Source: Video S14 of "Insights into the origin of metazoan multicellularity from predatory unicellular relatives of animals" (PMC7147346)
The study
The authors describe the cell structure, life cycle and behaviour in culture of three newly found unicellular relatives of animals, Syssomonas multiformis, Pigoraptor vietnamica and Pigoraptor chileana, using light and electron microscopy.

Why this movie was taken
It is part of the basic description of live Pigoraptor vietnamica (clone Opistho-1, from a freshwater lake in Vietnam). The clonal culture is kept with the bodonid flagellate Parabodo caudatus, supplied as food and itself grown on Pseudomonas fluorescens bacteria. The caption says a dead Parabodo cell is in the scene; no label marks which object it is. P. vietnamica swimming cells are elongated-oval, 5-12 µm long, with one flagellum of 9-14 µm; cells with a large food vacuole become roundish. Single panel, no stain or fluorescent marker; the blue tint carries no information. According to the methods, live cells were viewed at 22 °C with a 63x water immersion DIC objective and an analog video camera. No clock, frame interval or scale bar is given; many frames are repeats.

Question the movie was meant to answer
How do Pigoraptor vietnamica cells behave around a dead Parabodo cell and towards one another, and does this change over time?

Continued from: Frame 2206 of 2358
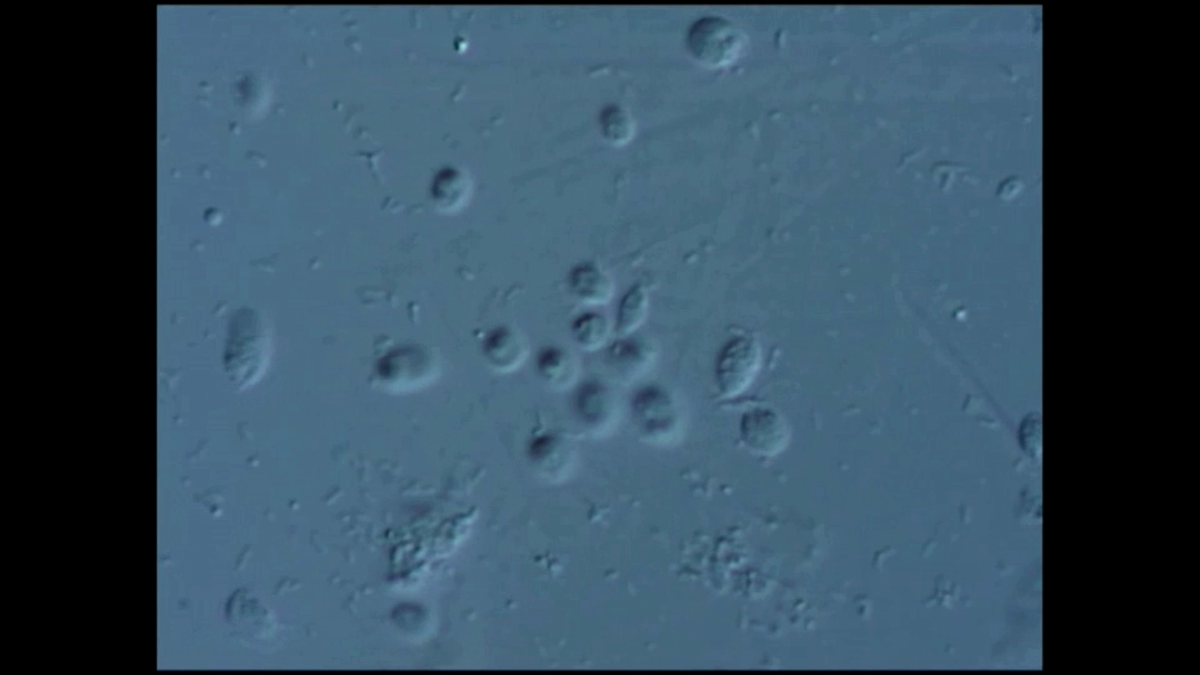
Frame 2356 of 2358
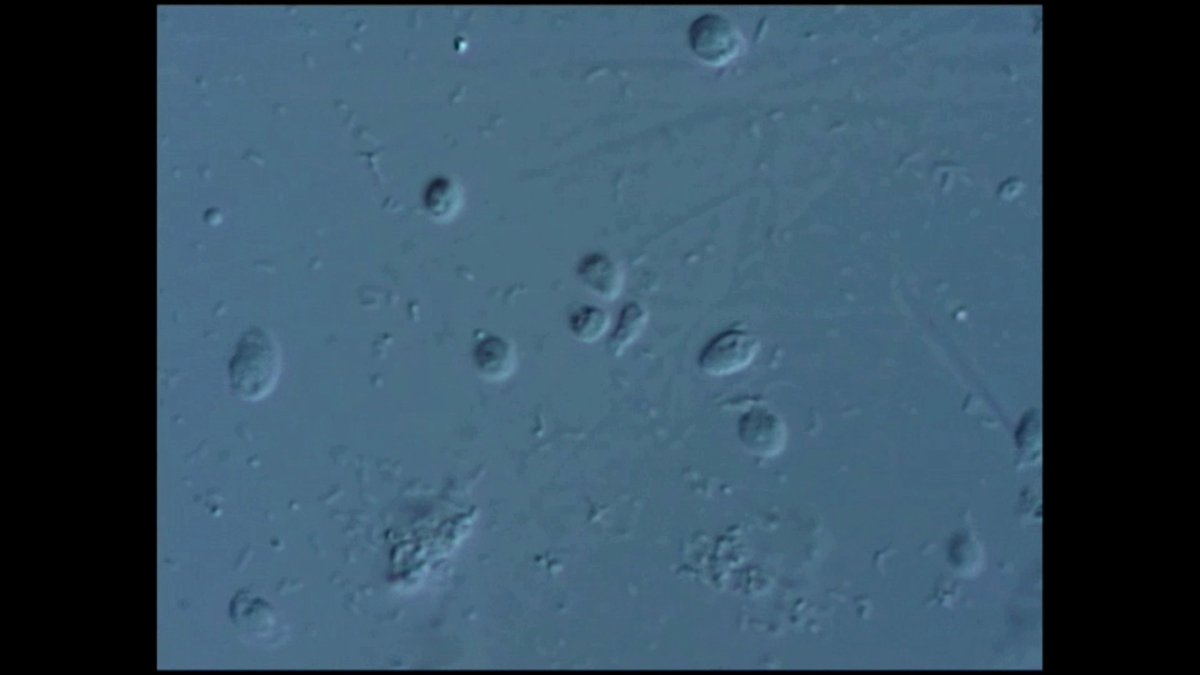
The Pigoraptor gathering is coming apart near the glass. At first the core cells hold their places and the lower ones sharpen there, with no granular mass visible in the space between them. Then the three inner cells on the side toward the neighbouring pair blur almost together, with widening dark halos, within about 20 frames. The bacteria and the other cells are still sharp, so these three really lift out of the plane. Such a joint departure would fit cells rising with a shared remnant, or release once food was exhausted; neither is shown.

The other losses are less certain. Two outer cells and one inner cell pale steadily in place over the last 40 frames without swelling into halos, and at the same pace. The picture is therefore probably cross-fading again, into a last clip, so they may have left during a gap that is not shown.

Three inner cells stay clustered at the end, including the tapered one, whose outline becomes irregular. About seven outlines remain, against 13 before, with similar focus on the bacteria. The pair's spindle-shaped member still swings in place, as if tethered. No carcass is visible in the vacated centre, so it may have been eaten or carried away. Overall, Pigoraptor gathered and probably fed jointly, without visible fusion, in a reversible aggregate.

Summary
*Pigoraptor vietnamica* gathers at a dead *Parabodo*, probably drawn or held by leaking solutes. It forms a stable core of probable feeders with a mobile crowd around it. No clock is given, the picture is held still during the labels (about 77–195), and the later part is several clips joined by cross-fades (about 1795–1845, 1993–2041 and 2155–2209, probably also 2317 to the end). Frame numbers therefore give order, not duration, and changes across those joins were not watched. At frame 1, two tapered cells meet at the carcass and a third lies close. Swimmers approach by frames 81–256, and by frame 556 a crowd has formed. At frame 726 a third cell probably attaches, with its flagellum outward. At frame 1391 a second tier of cells comes into focus, and at 1456 about six cells encircle a small remnant. A large, loose outer ring is present in the clip from 1849 to 1993, and exchanges cells. In the later clips the outlines fall to about 17 (2041), 13 (2257) and seven (2356), with the carcass no longer visible.

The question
Partly answered. Cells gather around the carcass, and outlines in and near the group, including the neighbouring pair, rise to about 19 (1793) and about 25 (1849), then fall. Inner cells point narrowed ends at the carcass and stay (1, 726, 1456), some in the same places across a join (1985, 2041), while outer cells arrive, search and leave (1606, 1886, 2085–2165). Towards one another they are mostly tolerant: newcomers settle beside or above feeders with no visible fusion. One outer cell moved off as two ovals arrived beside it (913–925), so mild displacement is possible. Joint feeding is likely, but no contents are seen passing and the shrinking carcass is often obscured. Attraction is inferred from arrivals, without a measured gradient. The arrows identify only three cells, so some visitors could be *Parabodo*. Dispersal is probable: three inner cells lift away together (2305–2325) while bacteria stay in focus, and 13 outlines become seven at similar focus, although higher layers were not viewed again. In the companion movie of *P. chileana* on a dead *Parabodo*, a similar crowd swells and then leaves, ending with no cells at the site.

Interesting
1. Several cells roughly 25–90 µm from the carcass hardly move from frame 1 to 2356, including the neighbouring pair, one of which swings as if tethered. They may be fed, or stuck to the glass. I am confident they stay, unsure why. Test: label prey, then compare responses of fed and starved cells on non-stick glass.

2. Outer cells linger with clear gaps between them (1886), and one toured the edge of the core and left (2085–2165). Cues from feeders, not only the carcass, might hold them there. This is a guess. Test: track cells in three dimensions around a carcass alone, a carcass with feeders, and a bead, and add medium from feeding cells.

3. Inner cells taper toward the carcass while faint lines trail outward (726, 1456). This suggests feeding by the end opposite the flagellum, with several cells sharing one prey. I am moderately confident of the orientation, less so of uptake. Test: fluorescently labelled dead *Parabodo*, watching for signal entering several cells, and electron microscopy of the contacts.

